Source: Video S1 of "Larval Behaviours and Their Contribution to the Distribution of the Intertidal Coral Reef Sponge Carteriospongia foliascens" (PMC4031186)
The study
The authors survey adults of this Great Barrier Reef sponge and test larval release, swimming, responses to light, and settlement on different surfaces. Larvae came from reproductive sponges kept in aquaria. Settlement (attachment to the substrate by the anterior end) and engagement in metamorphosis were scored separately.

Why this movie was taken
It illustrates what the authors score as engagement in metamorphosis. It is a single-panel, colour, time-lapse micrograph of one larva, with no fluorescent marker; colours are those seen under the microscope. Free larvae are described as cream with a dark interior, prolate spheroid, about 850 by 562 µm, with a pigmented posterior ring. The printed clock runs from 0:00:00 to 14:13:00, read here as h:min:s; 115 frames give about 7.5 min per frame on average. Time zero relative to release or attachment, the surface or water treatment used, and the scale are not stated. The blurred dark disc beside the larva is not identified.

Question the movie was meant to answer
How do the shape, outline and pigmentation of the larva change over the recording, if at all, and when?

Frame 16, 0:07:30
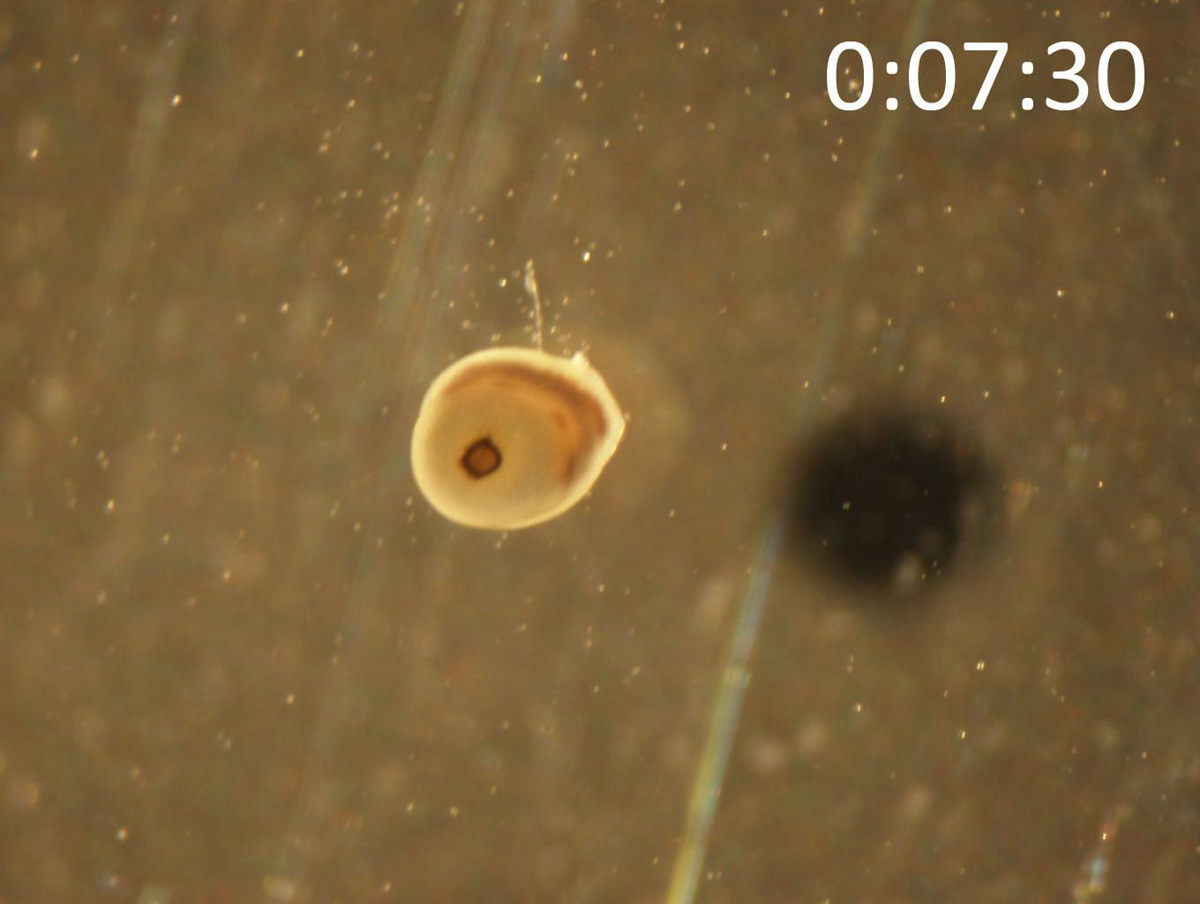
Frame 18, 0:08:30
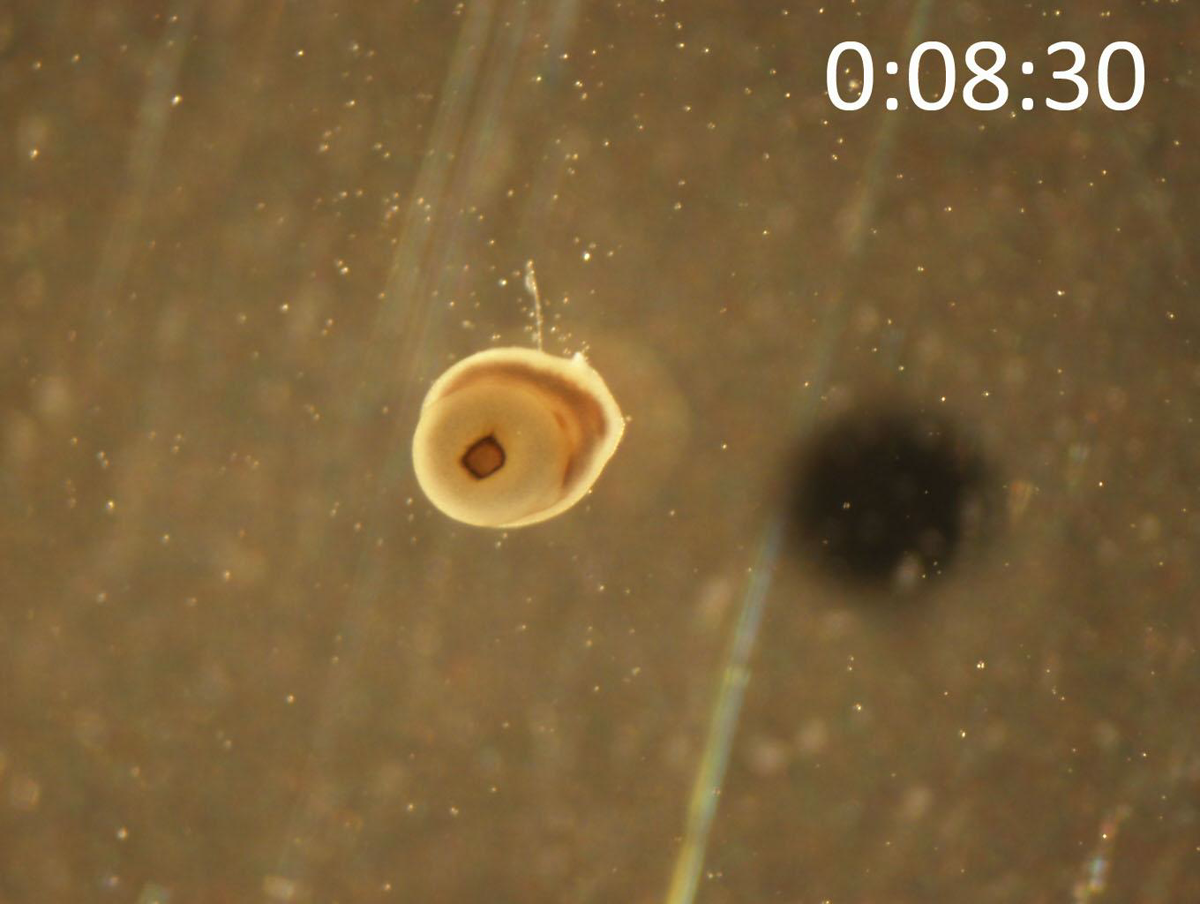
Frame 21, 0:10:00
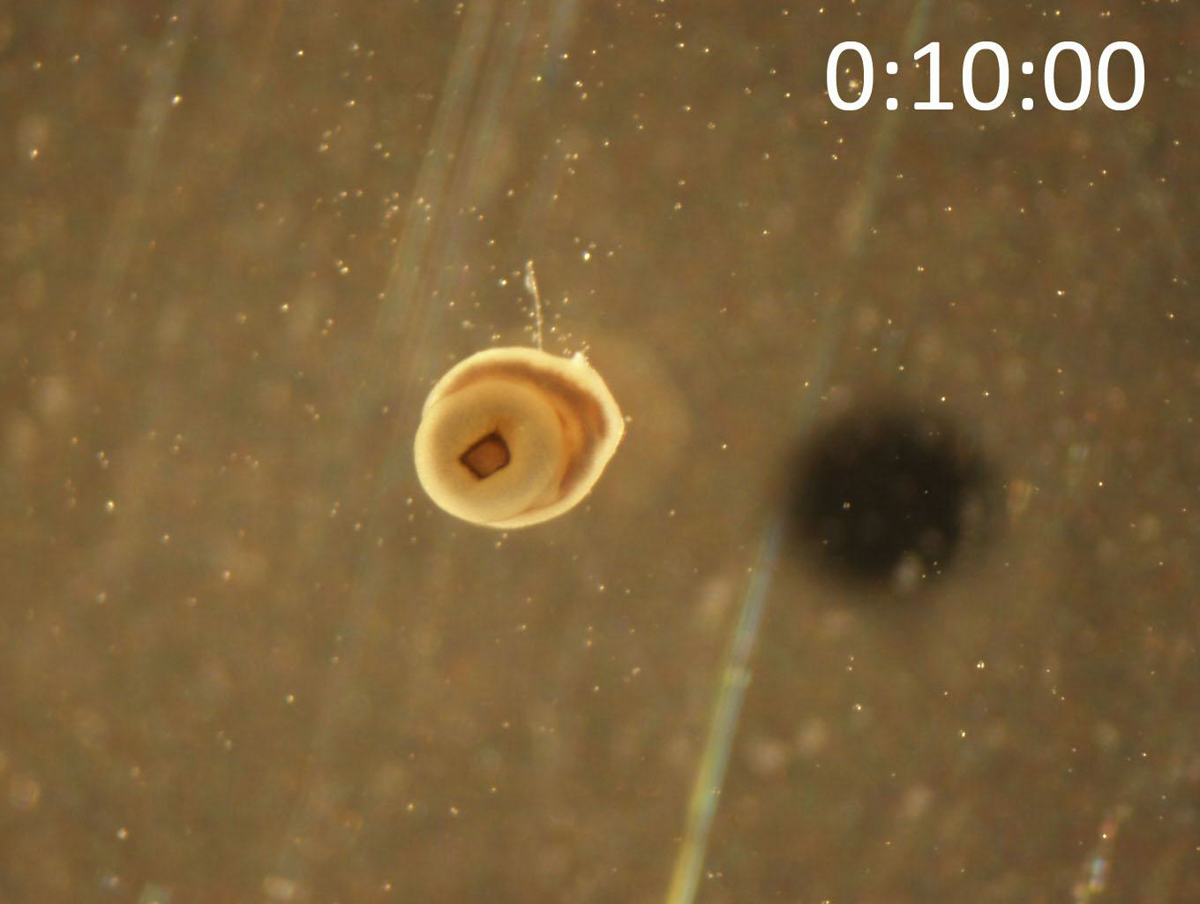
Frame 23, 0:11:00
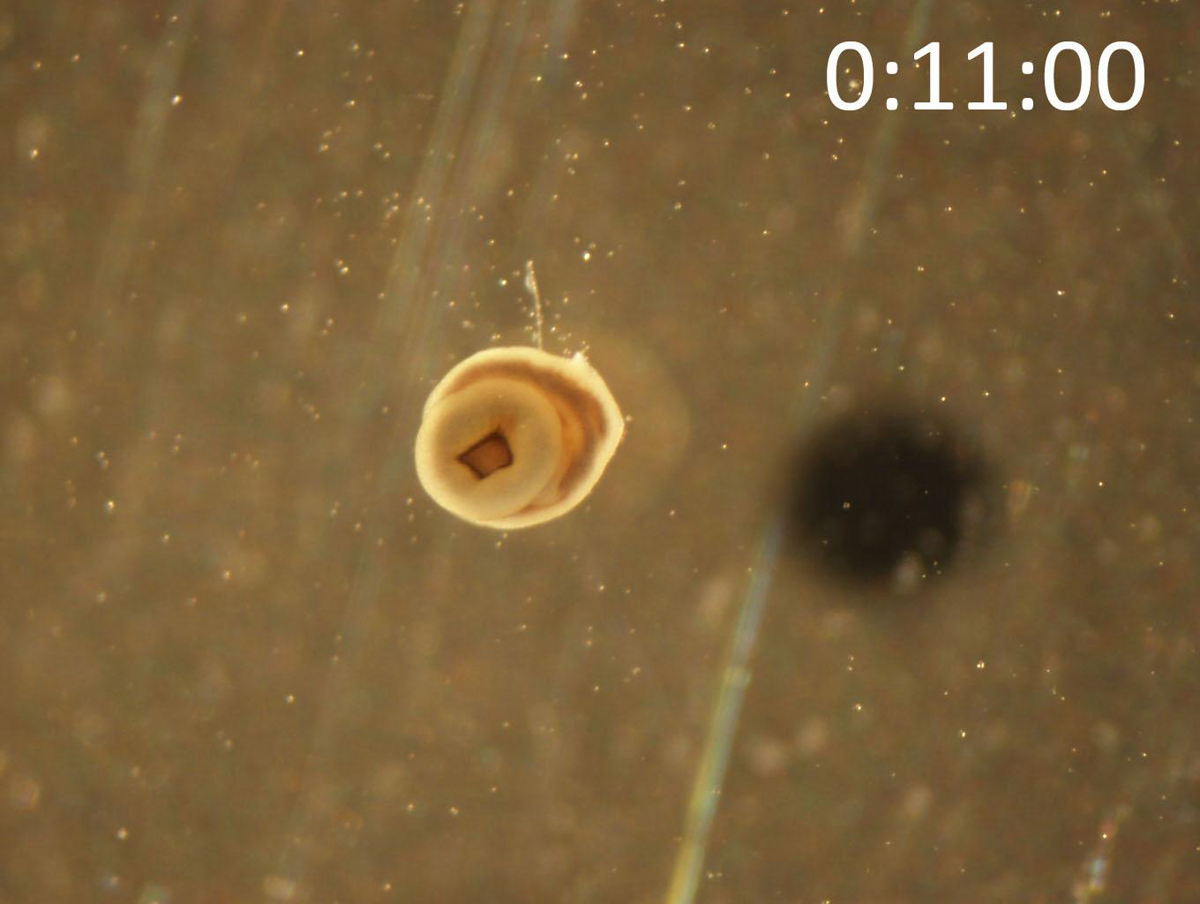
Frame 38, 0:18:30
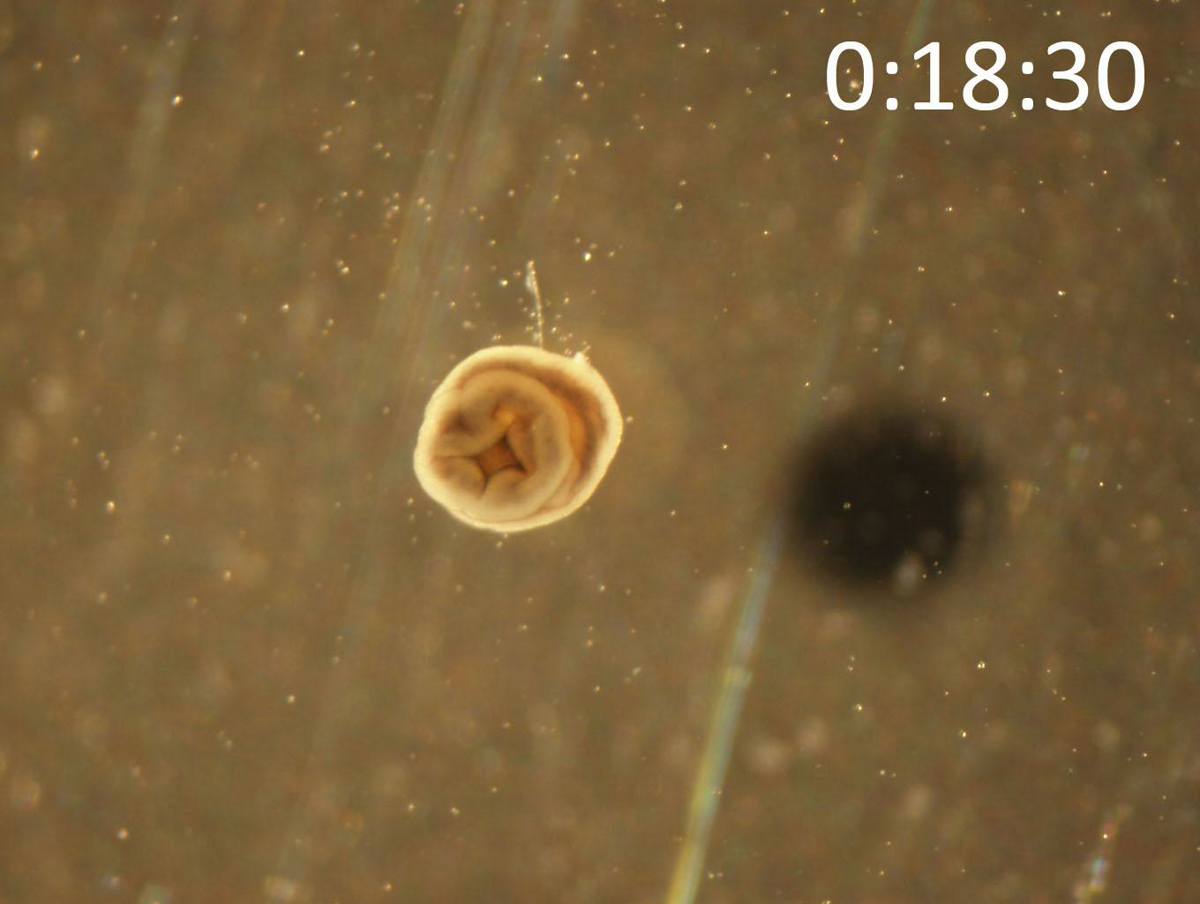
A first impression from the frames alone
The four corners of the ring prefigure the main folds of the posterior cap. Seen: a four-sided ring is present by about 0:08:30 to 0:11:00. Its sides then bow inward to make a four-pointed star at 0:13:00, and furrows run outward from the points and divide the cap into plump lobes by 0:14:30 to 0:18:30. The fold sites therefore seem set minutes before the cap buckles. Inference: the low number of folds could come from a buckling mode of the layer, or from pre-existing stiff or contractile sites around the ring. If the number repeats between larvae, folding is patterned and not random crumpling.

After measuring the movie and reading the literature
Ring corners become first folds, not all
In one filmed sponge larva, the dark ring at its rear becomes four-cornered as that end draws in, and all four corners lead into the first four creases, but by 18:30 only three of the six outer furrows lie at corner positions.

This rests on one larva and one movie. Whether the fold number repeats between larvae, and what makes the corners, cannot be tested here.

A settled larva of this sponge draws its posterior end inward at the dark ring. The first reader proposed that the ring's four corners set the main folds of the cap in advance.

The corners are real. The ring starts round, shrinks to about two-thirds of its area by 6:30, then widens with a four-sided outline whose sides bow inward into a star. Between 8:30 and 13:00 the corners keep their bearings to within 16 degrees. At 14:00, 4 of 4 creases just outside the ring lie within 6 degrees of a corner position at 11:00. The field is still and only two frames look defocused.

Four results narrow the claim. First, the wider fold pattern does not follow the corners: by 18:30 only 3 of 6 furrows on the outer cap are within 20 degrees of one. A pit midway between the upper and left corners emerges around 13:00 and becomes the darkest radial feature there. The reader named furrows between corners as refuting evidence. Second, the lower-left crease is weak beyond the ring. Third, onset is staggered, from about 4:30 for the upper corner to 11:00 for the lower-right, and spacing is uneven, 58 to 135 degrees, so this is not a regular four-fold mode. Fourth, evidence for earlier marking is mixed. The young ring bears about seven small teeth, near which the four corners later lie. A post hoc nearest-tooth test beats random rotation in frames 6-8 but not in frames 4-5; counting matches within 12 degrees shows no excess, and the whole outline does not predict the star before about 8:30.

The simplest reading is that a corner is the inner tip of a crease already forming, at the rim of an opening being drawn in. Corner and furrow are then one structure at two stages, and 'prefigures' overstates it. That mechanism is inferred (about 70%); the later widening of the ring shows that constriction alone is not enough. Preferred sites in the ring remain possible.

The authors report invagination at the ring and flattening, and I found no fold geometry in the passages read or in Figures 3, 7 and 8. Figure S4, which shows this process, was not available. Calcareous sponge larvae also invaginate through a temporary pore, and Volvox carteri opens by four lips. What is left as new is a modest detail: a four-cornered stage continuous with the first creases. Filming many larvae would settle it.

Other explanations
1) Pre-existing stiff or contractile ring sites fix the folds. For: persistent teeth from frames 4-8 near all four later corners; nearest-tooth test 0.006-0.019 in frames 6-8. Against: about three teeth come to nothing, whole-profile and within-12-degree tests fail, half the outer furrows at frame 38 are not at corners. About 20%.
2) Regular n = 4 elastic buckling mode. Against: spacings 58-135 degrees, staggered onset, later extra folds. Irregular, imperfection-driven buckling remains compatible with the best explanation. About 5%.
3) Viewing artefact as the cap tips upright, or focus. Tilt can make an ellipse, not four convex corners with inward-bowed sides; background still; corners persist through refocusing. About 3%.
4) Local drag from attachment or debris at upper right biases the strongest, upper corner: the rim spur lies on that side. Not excluded as a bias. About 2% alone.

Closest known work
Nearest: PMC4031186 (source, opened): same movie, invagination at the ring and flattening. Left as new: the four-cornered stage, its continuity with the first four creases, and the later pits between corners.
PMC12492467 (opened): calcareous sponge larvae invaginate the ciliated pole in about 10 min, leaving a temporary pore; other class and pole, no corner-to-fold tracking in the passages read.
PMC3324393 (opened): Volvox carteri opens by a swastika-shaped, four-lipped pore before inversion; lips curl outward, and it is an alga.
PMC2000352 (opened): Amphimedon pigment ring formation; no metamorphic folding in passages read.
PMC13713027 (opened by keyword): first hour of Amphimedon metamorphosis, ring labelled; no fold pattern in passages; its video not seen.
PMC4324781 (opened): C. foliascens settlement, sponges become flattened disks.
PMC10332607, PMC3266265, PMC4782300, PMC5797367 (opened by keyword): no fold description found.
PMC5799209 (abstract only): crease formation theory in compressed soft solids.
Older sponge metamorphosis papers cited by these were not available to read.

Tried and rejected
Drift or splice as cause: rejected. Regular four-fold mode: rejected. Corners giving all main folds: rejected, 3 of 6 outer furrows at frame 38. Early whole-profile prediction of the star: not supported for frames 1-12; the same test detects the match at frames 18-20. Nearest-tooth test: post hoc and mixed with the within-12-degree count. The four-vertex polygon fit ran at one threshold only before the script failed, and was replaced by the vertex-angle test.

